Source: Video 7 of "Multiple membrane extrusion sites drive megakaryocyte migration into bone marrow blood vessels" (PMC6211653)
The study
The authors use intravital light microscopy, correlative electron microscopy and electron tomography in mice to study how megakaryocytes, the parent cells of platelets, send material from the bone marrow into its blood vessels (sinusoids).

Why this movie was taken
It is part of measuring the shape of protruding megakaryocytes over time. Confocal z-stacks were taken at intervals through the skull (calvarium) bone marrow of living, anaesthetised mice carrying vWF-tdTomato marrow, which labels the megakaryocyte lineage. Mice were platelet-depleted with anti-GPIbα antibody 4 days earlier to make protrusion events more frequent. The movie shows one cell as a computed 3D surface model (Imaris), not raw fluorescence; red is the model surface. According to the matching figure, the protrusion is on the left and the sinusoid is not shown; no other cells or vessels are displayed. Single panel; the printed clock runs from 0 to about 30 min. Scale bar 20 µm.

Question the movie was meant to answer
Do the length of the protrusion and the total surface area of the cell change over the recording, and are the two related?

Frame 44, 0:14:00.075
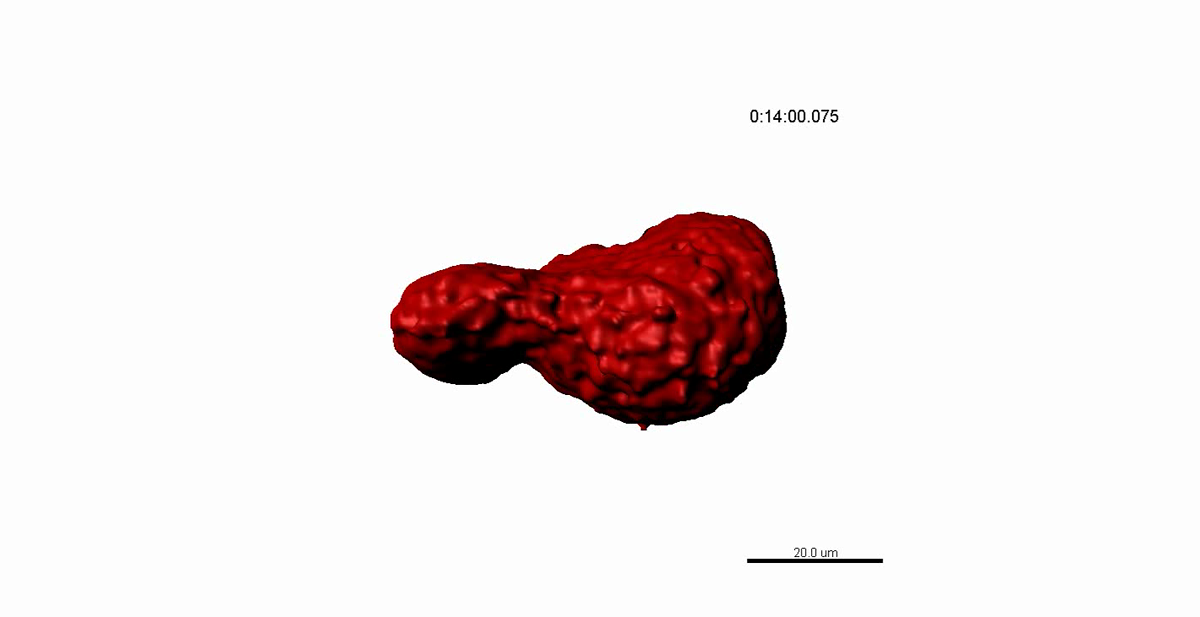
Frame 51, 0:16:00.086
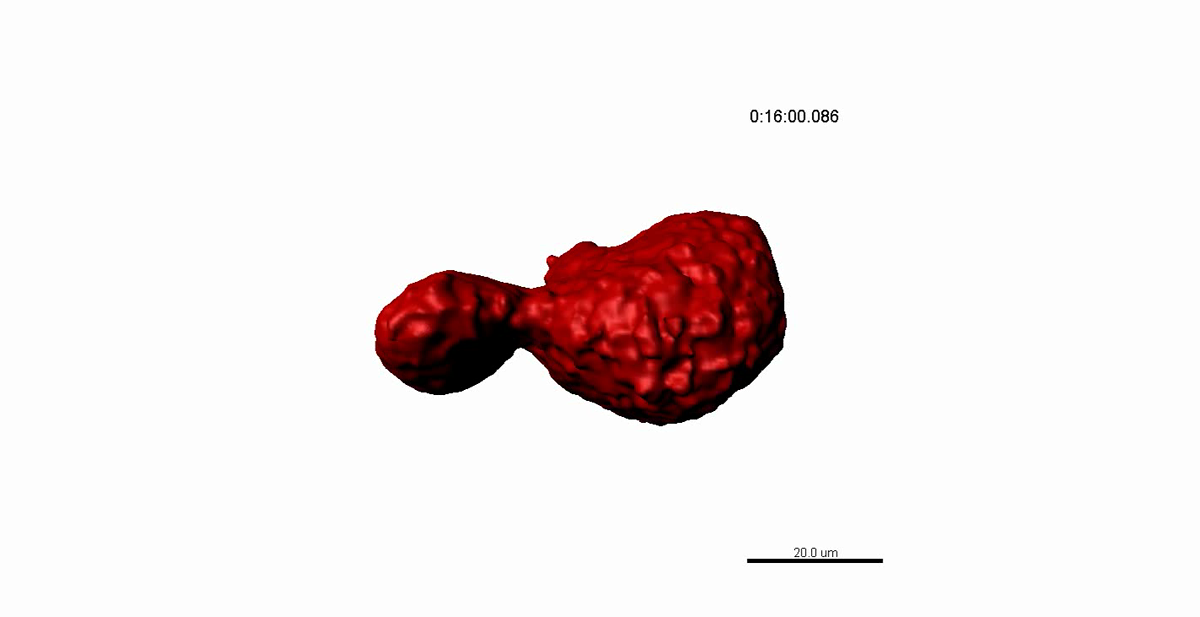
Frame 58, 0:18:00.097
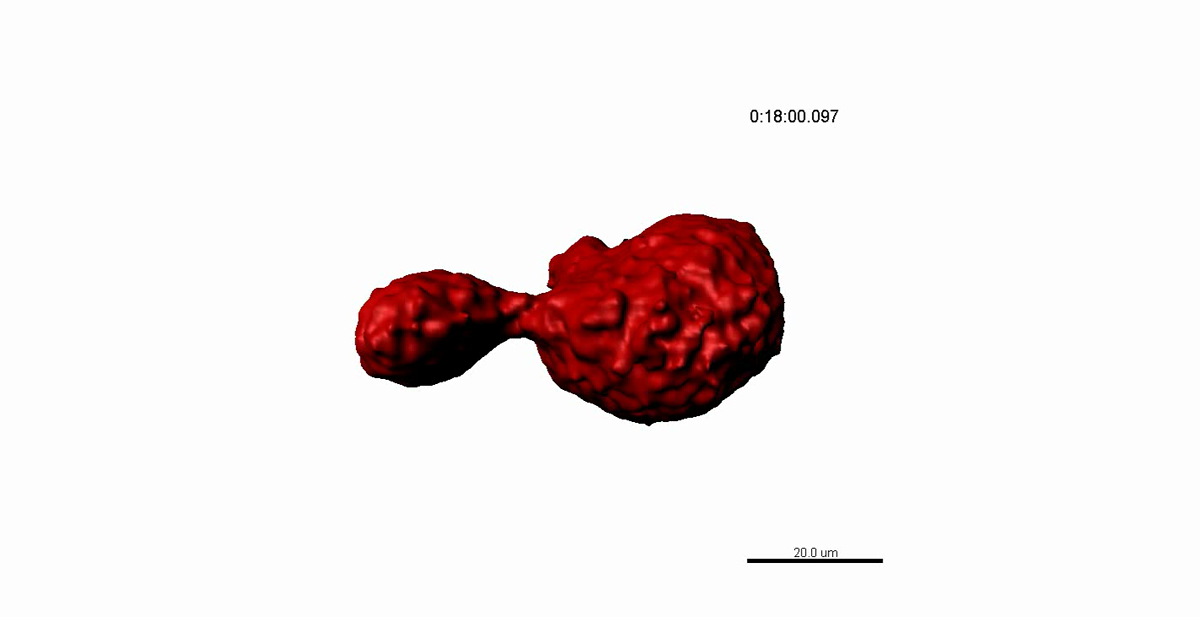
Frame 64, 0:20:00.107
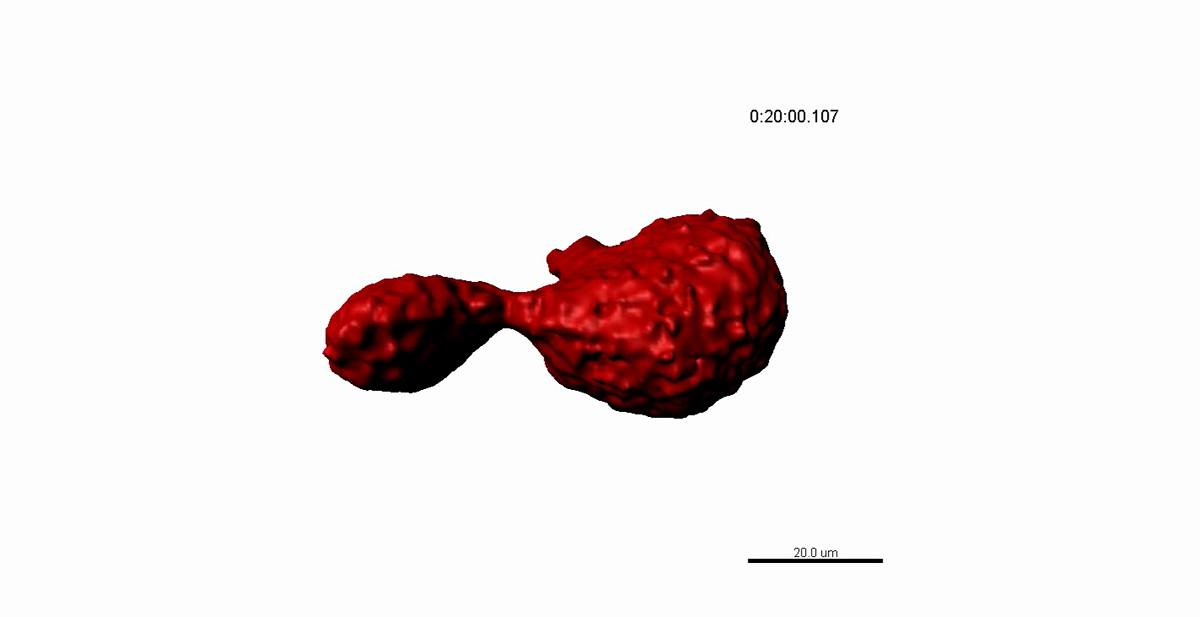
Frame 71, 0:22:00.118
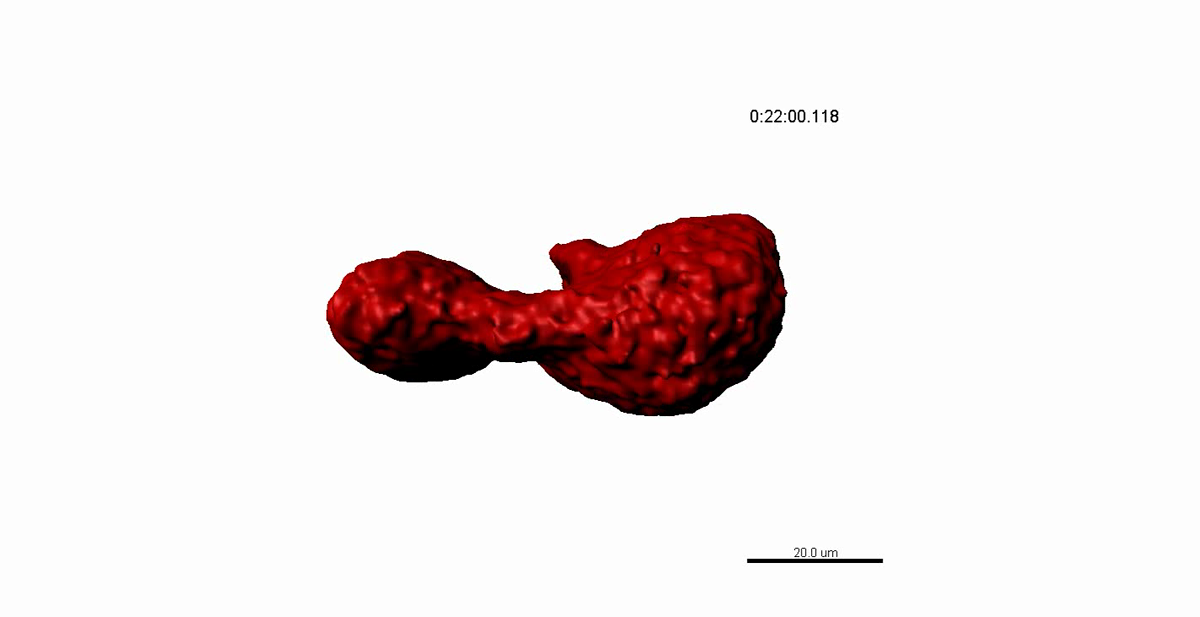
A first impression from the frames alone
The deep neck constriction is reversible twice, and the thick protrusion is largely withdrawn instead of released. Frames: the neck thins from about 14 µm (14 min) to about 5 µm (20 min), reopens to about 10 µm (22-24 min), collapses to about 3 µm (26 min), then refills to about 10 and 15 µm (28 and 30 min). No separate fragment is ever displayed. Established: megakaryocytes shed platelet-forming cytoplasm into sinusoids, so a bulb on a thin neck is easily read as release about to happen. Inference: a dumbbell shape is not a commitment to release. The cell can pass through it and return within minutes, so still images would overcount release events.

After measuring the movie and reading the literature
Cell neck narrows, reopens, and protrusion shortens
In a surface model of one platelet-forming bone-marrow cell, the neck of a thick protrusion narrowed and widened again twice and the protrusion then shortened, but two-minute sampling and a computed surface cannot prove that the neck stayed whole or that nothing was lost.

What could not be tested comes first. The movie gives one view of a computed surface of one cell, without raw signal or vessel wall. Whether cytoplasm stayed continuous through the neck, and what narrowed it, cannot be decided here.

Megakaryocytes push thick arms of cytoplasm into marrow sinusoids, and these arms are later released. A bulb on a thin neck looks close to release. Here the neck narrows and reopens in 2 of 2 episodes in 1 of 1 cell. Across 16 time points, the waist goes from 14.1 µm at 14 min to 5.6 at 20 min, 10.1 at 22-24 min, 3.0 at 26 min and 10.2 at 28 min; two measures agree. At 30 min there is no clear waist. The narrowest point stays within 4.5 µm of one place while the tip moves out and back. That would fit an exit anchored in the vessel wall, as the paper describes, but the wall is not shown.

The first episode is the firmer one. The second rests on a single model, which also has a flat-cut process on its far side.

Was the protrusion withdrawn? Its length says yes, in part: 35.5 to 17.0 µm beyond the waist plane, still longer than at the start. Volume is less kind. From 26 to 30 min the bulb proxy loses 4015 µm3, the body gains 1221, and 2794 are unaccounted for. From 22 to 24 min both shrink, and at the first reopening the bulb grew, so that reopening was not a withdrawal. Published surface area falls only about 11% from 26 to 30 min, against about 37% held beyond the plane. Whole-bulb loss is therefore unlikely; partial loss is not excluded. In the authors' correlative experiment an extension that was seen live proved fully detached by electron microscopy, so hidden scission is a fair rival.

The paper already plots the shortening (Fig 7B) and writes that Video 4 extensions protrude and retract. Fig S3A shows another rise and fall, with area staying high; S3B shows a collapse of both values. Fig 7A leaves out the thinnest neck and the shortened end. I found no description of neck width over time. The nearest other papers opened give static pore sizes or intravital release.

Verdict: a real feature of this model, best read as a neck that can reopen in one platelet-depleted animal's cell. The first reader's wider claim, that still images overcount release, has no count behind it. Raw stacks at 30 s or faster with labelled endothelium, and photobleaching across the neck, would test continuity.

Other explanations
(1) Partial or hidden severing, with a remaining stump or a nearby piece joined by the surface: about 25%. For: 13% fall in total proxy from 26 to 30 min; in the Video 4/Fig 3 experiment the smaller extension (M1) was found fully separate by EM, with scission in the parenchyma, so connection is not certain from light microscopy. Against: published area falls only 11%; body proxy rises; waist position is kept. (2) Segmentation or threshold artefact: about 15% for both cycles, about 35% for the 3 µm depth of the second. For: Imaris surfaces from 3-4 µm optical sections; flat-cut process only at 26 min. Against: the first narrowing is graded from 14.1 to 5.6 µm over four time points and reopening persists for two. (3) Rotation of a flattened neck or foreshortening: about 5%. For: one view only; published/revolution area is highest at 30 min (2.27 against 2.03-2.20). Against: width and position follow an ordered course with a stationary waist; but the true 3D section is untested. (4) Blood flow as the cause of extension or return: compatible with any of these; flow is not shown.

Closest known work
Nearest: PMC6211653 (the source, opened): same cell, shortening plotted; protrude-and-retract stated for another experiment. Left as new: the neck's width over time and its two reopenings. PMC12507435 (opened, passages): mean endothelial pores 4.3-4.6 µm; averages, no change of width in time. PMC8063926 (opened, passages): fixed tissue; protrusions form new pores in endothelium, with anchoring filaments; no dynamics. PMC5481742 (opened, passages): intravital wild-type proplatelets and RhoA-null release of very large fragments; release, not reversal. PMC5527048 (opened, passages): 1 frame/min intravital imaging, also after platelet depletion; no neck measure. PMC10572188 (opened, passages): embryonic platelet release by budding; no reversal found. PMC7589885 (opened, passages): retraction of proplatelet-like processes in culture, with cell death after PAK1 depletion or deacetylase inhibitors. Junt et al., cited by the source for extension/retraction of proplatelet-like structures in vivo, was not found or opened, so the neck could be described there.

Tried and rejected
Repeated frames: held time points, not extra data. Threshold dependence of the neck: small. Volume accounting: came out partly against withdrawal. Surface-area accounting: speaks against loss of the whole bulb only, not of part. My earlier neck-length correlation (r = -0.65) is dropped: before 14 min the search returned the edge of its window and not a neck. My earlier fivefold 16-3-16 µm claim is dropped: 16 µm is a shoulder width without a waist. My earlier conflict with the paper's anchoring model is dropped: 17 µm of protrusion still lies beyond the waist plane at 30 min, so it has not slipped back into the marrow. Video 4 kymograph: movement seen, neck unresolved. Video 1: thin cultured proplatelets over 17 h, not comparable. Overcounting of release by still images: needs many cells and observed releases; untested.

